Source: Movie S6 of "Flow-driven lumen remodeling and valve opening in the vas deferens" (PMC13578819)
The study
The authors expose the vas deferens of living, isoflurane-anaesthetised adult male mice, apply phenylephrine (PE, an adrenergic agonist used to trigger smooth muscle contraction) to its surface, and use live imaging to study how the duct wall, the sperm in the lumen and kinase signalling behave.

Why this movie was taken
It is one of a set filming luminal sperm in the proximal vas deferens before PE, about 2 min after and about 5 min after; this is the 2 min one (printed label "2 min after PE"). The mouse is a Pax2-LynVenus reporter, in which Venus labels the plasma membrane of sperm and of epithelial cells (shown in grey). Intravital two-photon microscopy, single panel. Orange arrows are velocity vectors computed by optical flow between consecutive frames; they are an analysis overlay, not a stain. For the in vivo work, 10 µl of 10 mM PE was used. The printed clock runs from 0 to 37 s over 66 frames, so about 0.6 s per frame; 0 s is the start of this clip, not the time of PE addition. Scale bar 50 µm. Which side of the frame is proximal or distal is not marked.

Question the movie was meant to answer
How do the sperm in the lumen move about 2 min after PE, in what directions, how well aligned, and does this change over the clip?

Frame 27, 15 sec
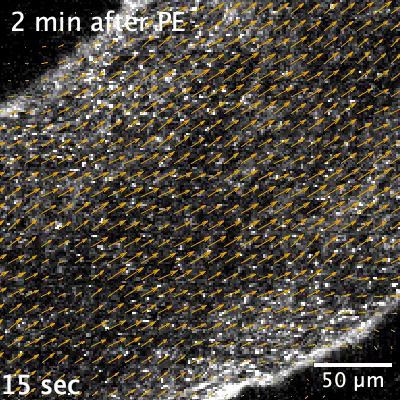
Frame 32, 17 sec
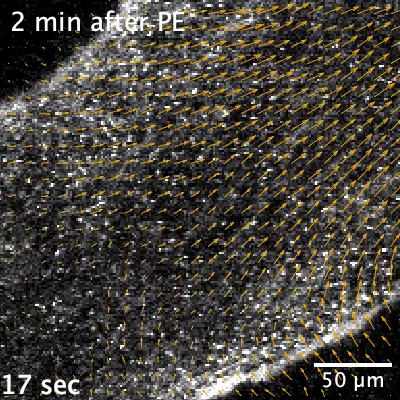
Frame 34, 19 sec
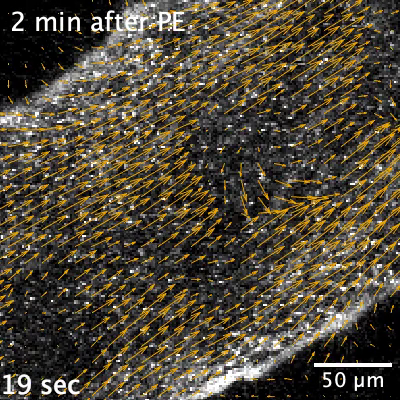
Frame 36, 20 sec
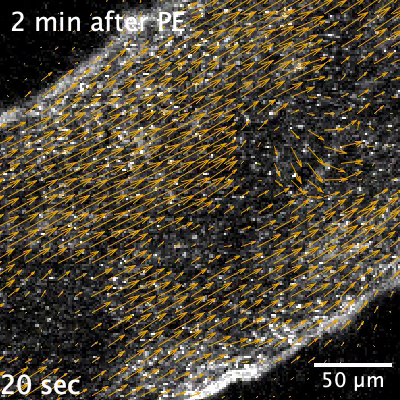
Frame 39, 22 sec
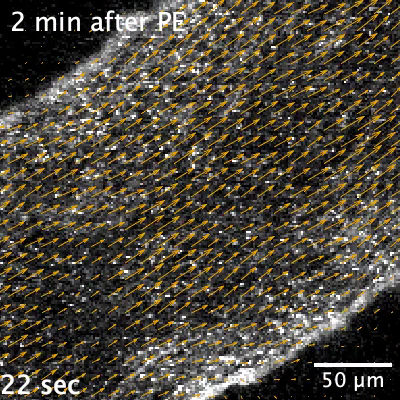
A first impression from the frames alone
The local wall closes and stalls the inflow before the upstream surge arrives, the reverse of the order expected for a contraction wave travelling with the flow. In the frames, the band beside the downstream half turns inward at frame 32, while upstream sperm on that side nearly stop and downstream sperm keep going. The opposite band follows. Only by frame 34 do sperm surge across most of the lumen, and the surge peaks near frames 35-36, when narrowing is almost complete. Established knowledge: a ring travelling with the flow should push contents through a segment before that segment narrows. Inference: contraction may start here or downstream and recruit muscle upstream afterwards, or both sites may contract almost together and the release of a brief counter-pressure gives the surge. Transport direction would then not simply follow the direction of contraction spread. The clip holds one event sampled at about 0.6 s, and longitudinal shortening or duct displacement remains possible.

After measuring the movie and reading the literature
Sperm duct squeezes, then a forward surge follows
In three of three filmed squeezes of the drug-stimulated mouse sperm duct, the forward surge of sperm follows the start of narrowing, but the impression that one wall moves before the other comes mainly from line-by-line scanning.

Wave direction and the cause of the surge could not be tested: only 250 µm of duct is filmed, proximal and distal are unmarked, and one frame takes about 0.6 s.

What is seen is this. About 17 s into the clip both epithelial edges move inward by about 20 µm in total, 8% of the width. In the first narrowing step, sperm entering the field slow from about 10 to 3.6 px per frame, while sperm leaving it keep their speed. All then surge forward at 22-28 px per frame, and flow is back near its earlier speed within three seconds. In three of three squeezes (one here, two in the five-minute movie) the surge follows narrowing. The interval is only about 0.2 s here, where the two overlap, and about 1 s in the other movie. The pre-drug movie has no abrupt squeeze.

Two parts of the first reading need correcting. The lower wall seems to lead the upper by 0.72, 0.73 and 0.65 frame in the three events. Scanning from top to bottom predicts 0.63, 0.61 and 0.60, and in the lumen the surge appears earlier in lower rows at five of five positions. The scan direction is inferred, and a residual lead of 0.05-0.12 frame remains. Nor does the downstream half lead here: on the lower wall the upstream end moves first, and the upper wall has no gradient.

The upstream stall also needs no blocked passage. A narrowing segment displaces its contents, and the speed gradient is of the same order as the narrowing. The unchanged outflow suggests some resistance downstream as well.

Is this the reverse of a wave travelling with the flow? Only partly. Backward flow and slight widening precede narrowing in two of three squeezes, both five-minute ones. Here flow never reverses, slowing coincides with narrowing, and flow rises slightly just before. Corrected wall timing favours downstream-first in one of three. Near-simultaneous squeezing of a longer segment, with a push from upstream, is my preferred inference; the surge's slightly earlier half-rise downstream does not favour it. The duct also slides lengthwise.

The source paper reports early backward then forward flow, and contraction-driven oscillation at five minutes; I found no wall-against-flow timing in the text read, and its Fig. 2 images could not be opened. Pendular flow from phasic contractions is known in the epididymal duct, and retrograde waves in lymphatics. What is left is a modest timing detail in three events.

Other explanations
(1) Contraction spreads against transport (distal to proximal), about 20%. For: in S7, 2 of 2 squeezes follow backward flow and 3-4 px of widening at each edge; the second S7 squeeze has downstream earlier on both walls (-0.74, -0.78 frame/100 px). Against: the first S7 squeeze has opposite signs (+0.32, -0.37); S6 has +0.51 and -0.01; S6 has no backward flow and no clear widening; and forward flow in S6 rises slightly (about 1 px/frame, to 11-12) just before the squeeze, which a wave arriving from upstream could also give.
(2) Longitudinal shortening or sliding of the duct, about 20% as main cause, and a likely contributor. For: in S7 the wall slides about -12 then +12 to +16 px/frame with the cycle (weak correlation peaks, smooth in time); PE shortens the duct. Against: lumen speeds are several times larger; the lower wall in S6 slides only 2-6 px/frame.
(3) Line-scan skew: accepted for the side-to-side lag (about 90%); scan direction is inferred from noise shape, the three wall lags and 5 of 5 lumen positions, not stated in the Methods passages read. It cannot make the stall or surge.
(4) Tissue shift: rigid in-plane shift is excluded because both edges move inward; a focus change contributing to the narrowing is not excluded.

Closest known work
Nearest: PMC13578819 (source, opened): backward-then-forward flow just after PE and contraction-driven oscillation at 5 min. Left as new: only the frame-level order of wall narrowing and flow in 3 squeezes, and the line-scan explanation. PMC3963912 (opened at passages): isolated rat epididymal duct, phasic contractions mostly drive pendular, bidirectional flow, with some one-way waves; different duct, ex vivo. PMC12148206 (opened at passages): lymphatic contraction waves normally biased retrograde; different organ. PMC3749770 (opened at passages): vas deferens review; nothing found on flow versus wave order. PMC13289718 (not opened, abstract): rolling-shutter distortion in point scanning is known.

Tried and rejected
One side first: rejected as line-scan skew. Real vortex at frames 34-36: rejected. Fixed-threshold wall tracing failed because of label and scale bar; redone with masks. Wave speed along the wall: abandoned, slopes disagree. S1 seen only as coarse stills, so it cannot give the direction of later contractions. S7 peak backward speeds (65-74 px/frame) have weak correlation peaks near the search limit; only sign and order are used. My earlier statement that flow slows before narrowing in all three events was too strong; it holds in 2 of 3.

